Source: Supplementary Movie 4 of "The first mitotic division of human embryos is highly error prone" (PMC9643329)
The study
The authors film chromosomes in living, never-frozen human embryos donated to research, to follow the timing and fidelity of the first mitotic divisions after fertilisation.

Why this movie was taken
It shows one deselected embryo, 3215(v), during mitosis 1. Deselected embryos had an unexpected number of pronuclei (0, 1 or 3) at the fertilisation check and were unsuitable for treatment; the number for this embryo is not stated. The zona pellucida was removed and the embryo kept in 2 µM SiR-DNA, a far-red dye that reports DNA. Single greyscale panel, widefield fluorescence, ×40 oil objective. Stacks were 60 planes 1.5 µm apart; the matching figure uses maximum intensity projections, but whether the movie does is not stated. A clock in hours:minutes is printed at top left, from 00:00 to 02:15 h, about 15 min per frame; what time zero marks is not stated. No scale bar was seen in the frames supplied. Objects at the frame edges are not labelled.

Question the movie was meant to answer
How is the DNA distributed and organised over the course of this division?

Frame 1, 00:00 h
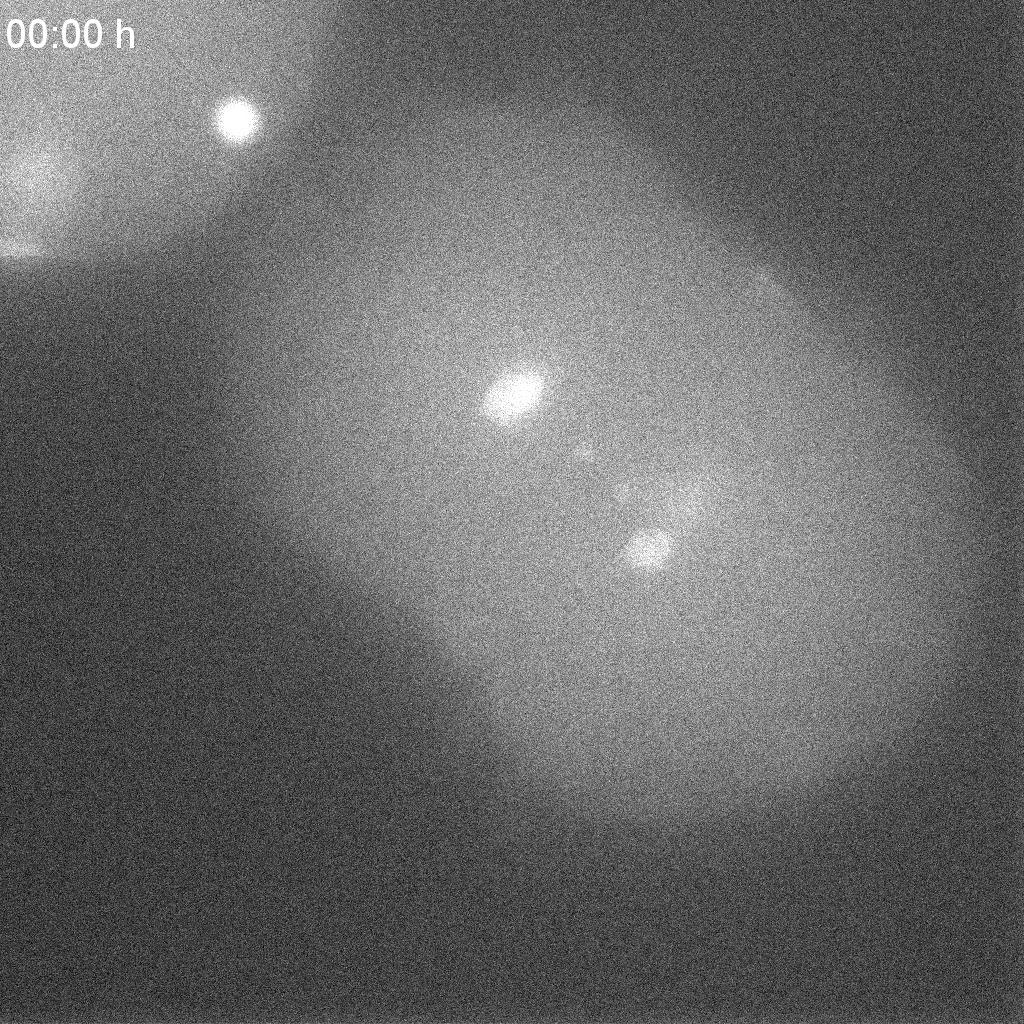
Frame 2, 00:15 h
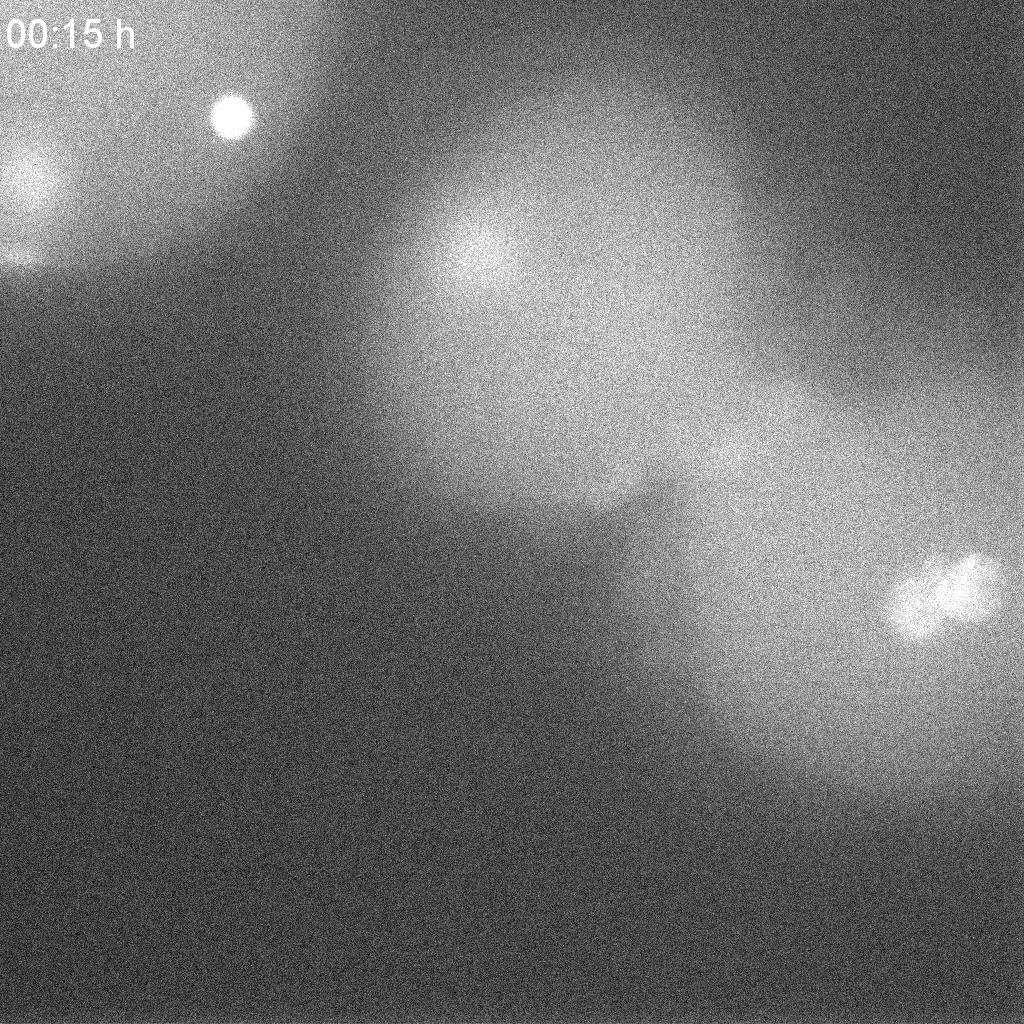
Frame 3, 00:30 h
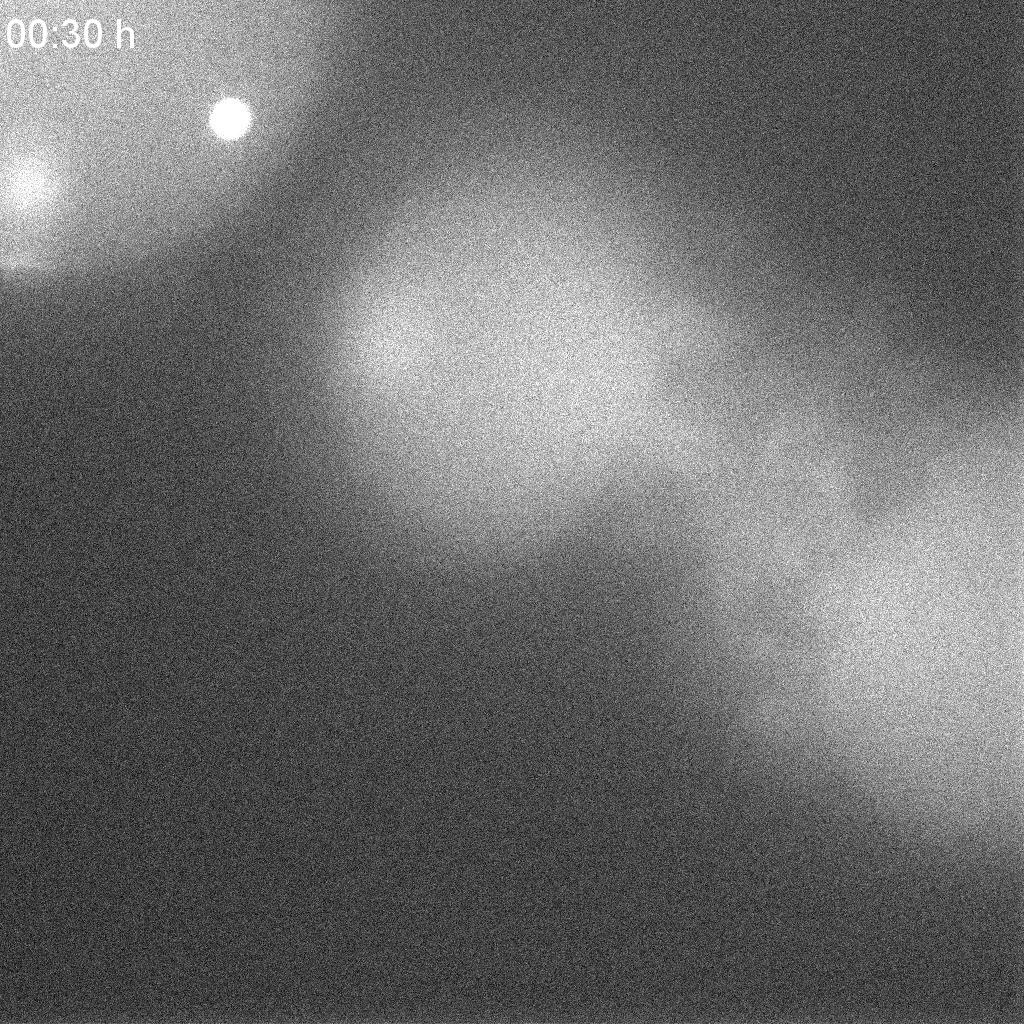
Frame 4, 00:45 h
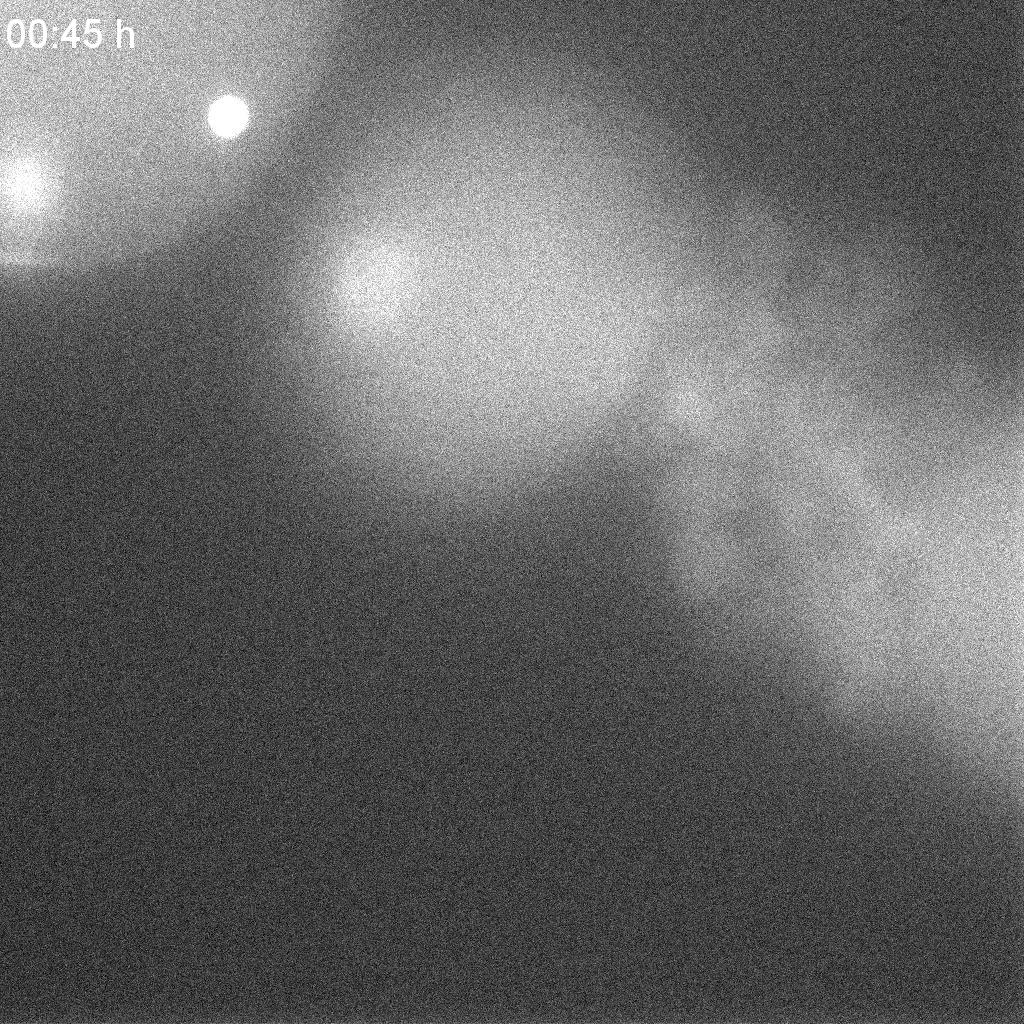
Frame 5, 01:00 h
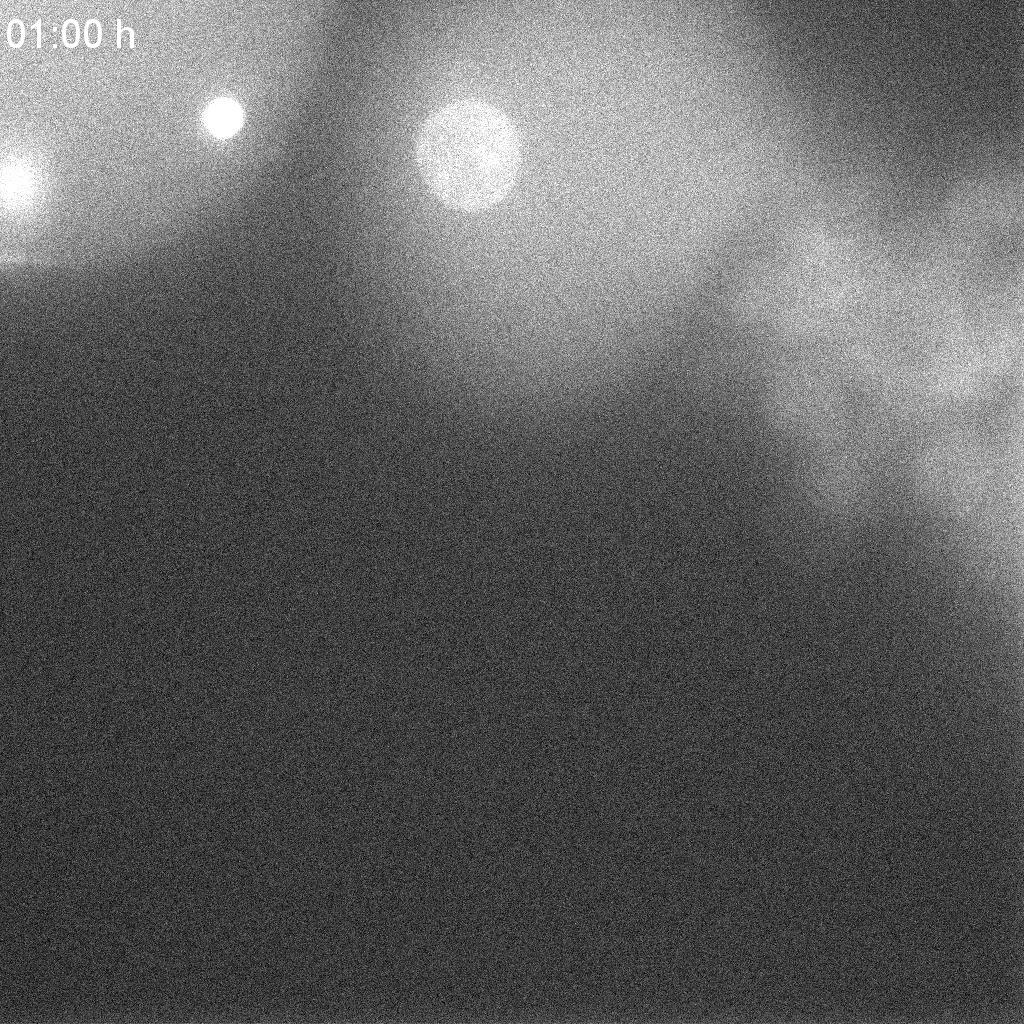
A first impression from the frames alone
Fragmentation starts at the closing furrow, before a smooth nucleus forms. The outline is smooth apart from a faint spot at 00:00 h, dim lobes bulge outside the neck by 00:15 h, and a persistent cluster fills the gap by 00:30 to 00:45 h. The visible lobes stay confined to the division site. A smooth nucleus is seen only at 01:00 h, and small bodies beside it after that. The order argues against fragmentation needing finished micronuclei. Inference: excess or misplaced contractility at the cleavage ring, or midzone signals disturbed by stragglers, sheds cytoplasm. Missegregation preceding both remains possible.

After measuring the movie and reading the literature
Embryo sheds fragments while its first division closes
A human embryo with stray chromosomes gathers small cell fragments at its closing first division; this movie cannot say whether they came before small extra nuclei, but a figure in the same paper shows another embryo bulging at its furrow while its chromosomes are still separating.

What cannot be shown comes first. The order of fragments and micronuclei is unresolved in this embryo. The source's Fig. 2d marks two micronuclei at 0:15, the frame of the first clear bulge, and one lies close to a faint spot in the movie's own neck. The reader's later landmark, a smooth nucleus at 01:00, fails because the upper DNA is out of focus from 00:15 to 00:45 while a neighbour's spot stays steady. No membrane, envelope or actomyosin marker was used, so pinch-off, sealing and contractility are untested.

What is seen is sound. At 00:00 stragglers lie between the separating DNA masses and most of the outline is smooth, though one cortical spot and an opposite notch are present. A bulge marks the SW flank at 00:15, and a cluster fills the gap by 00:30-00:45 and lasts to 02:15. SW texture rises from 1.25 to 1.85 times noise; the NE flank first falls, 1.47 to 1.22, then reaches 1.71; a pole box reaches 1.35. The paper's own 0:15 projection shows no distinct lobes. The cluster is firm; lobes on both flanks at 00:15 are not.

Elsewhere, 1 of 5 movies shows clear cleft fragments: Movie 11, zona intact and undyed, about 30 min after division. Movie 1 may. Movie 3, zona-free with lagging chromosomes, and Movie 10, mononucleated, largely do not. Movie 8 cannot be scored. None tests the order.

The useful addition is Supplementary Fig. 2a, another zona-free, dyed embryo, with three pronuclei. Its outline is smooth at anaphase onset; at furrow onset lobed protrusions stand at the furrow while DNA is still in three anaphase masses. That supports furrow bulging before nuclei re-form, in one embryo; whether those bulges persist as fragments is unknown. Fig. 3c shows labelled micronuclei without an evident cleft cluster, so micronuclei alone may not suffice.

The paper's text never mentions fragments or blebs. A review already ties fragments to cytokinesis, including their prevention by cytokinesis inhibitors; another argues that micronuclei come first. What is left is a further human example, with DNA visible, of fragmentation around furrowing. Stragglers precede it in both informative embryos, so mis-segregation could still be the cause. One-minute imaging with envelope and membrane markers would decide.

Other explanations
1. Micronuclei trigger fragmentation (about 25%). For: PMC10875028 says fragments appear only after micronuclei; micronuclei labelled at 0:15 here. Against: furrow protrusions during anaphase in 3172(ii); embryo 3457 has labelled micronuclei and no evident cleft cluster in its 2-cell merge (Fig. 3c).
2. Mis-segregation itself (not sealed micronuclei) is the cause (about 30%). For: stragglers precede lobes in this embryo and in 3172(ii). Against: Movie 3 has lagging chromosomes and a nearly clean cleft.
3. Excess furrow contractility or disturbed midzone (about 40%). For: site and phase; cytokinesis inhibitors prevent fragments (cited). Against: no actin, myosin or spindle label; wholly untested here. Rivals 2 and 3 can both hold.
4. Lobes already present out of focus at 00:00 (about 25%). For: spot, notch, depth change. Against: the 11-plane projection shows no cluster, but it covers only part of the cell.
5. Transient furrow blebs or ruffles, not shed fragments (about 20% for the first lobes). Against: the cluster persists two hours.
6. Zona removal or dye as sole cause (about 10%). Against: Movie 11 has a zona and no dye; Movie 3 lacks the zona and stays nearly clean.
7. Noise, polar body or neighbour (under 3%).

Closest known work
Nearest: PMC8836137 (passages read), review of human embryo fragmentation. It cites Alikani and colleagues: loss of spindle-cortex interplay goes with blebs and fragments, and cytokinesis inhibitors prevent fragments; also perivitelline-thread strain in first mitosis. Same: fragments tied to cytokinesis. Left as new: only a DNA-labelled human example with stragglers, one embryo.
PMC10875028 (opened), review: micronuclei likely precede fragments, yet it also allows fragments during or after abnormal division. Differs: favours the opposite order.
PMC11199590 (opened): live human first mitosis, no match for fragment or bleb.
PMC9643329: source.
PMC5945782: abstract only, bovine live chromosomes, not examined for fragmentation.

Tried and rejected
Noise as source: rejected, cytoplasm and background stay near noise. Stage defocus as source: not favoured, neighbour's spot steady. The 01:00 disc as the time of nuclear formation: rejected, DNA out of focus in frames 2-4. A fixed texture box on Movie 11 was not usable: cleft 9.5-10.3 before division, 7.2-7.7 at frames 25-27, 8.25 at frame 28, 11.3 at frames 30-32; it rises after division but barely exceeds the uncleaved value, so Movie 11 rests on sight. Movie 8 too blurred to score. Border blobs ignored as filter edge effects. Searches for a zona-removal study of fragmentation found none. My earlier draft called the order 'not supported'; Supplementary Fig. 2a changed that.

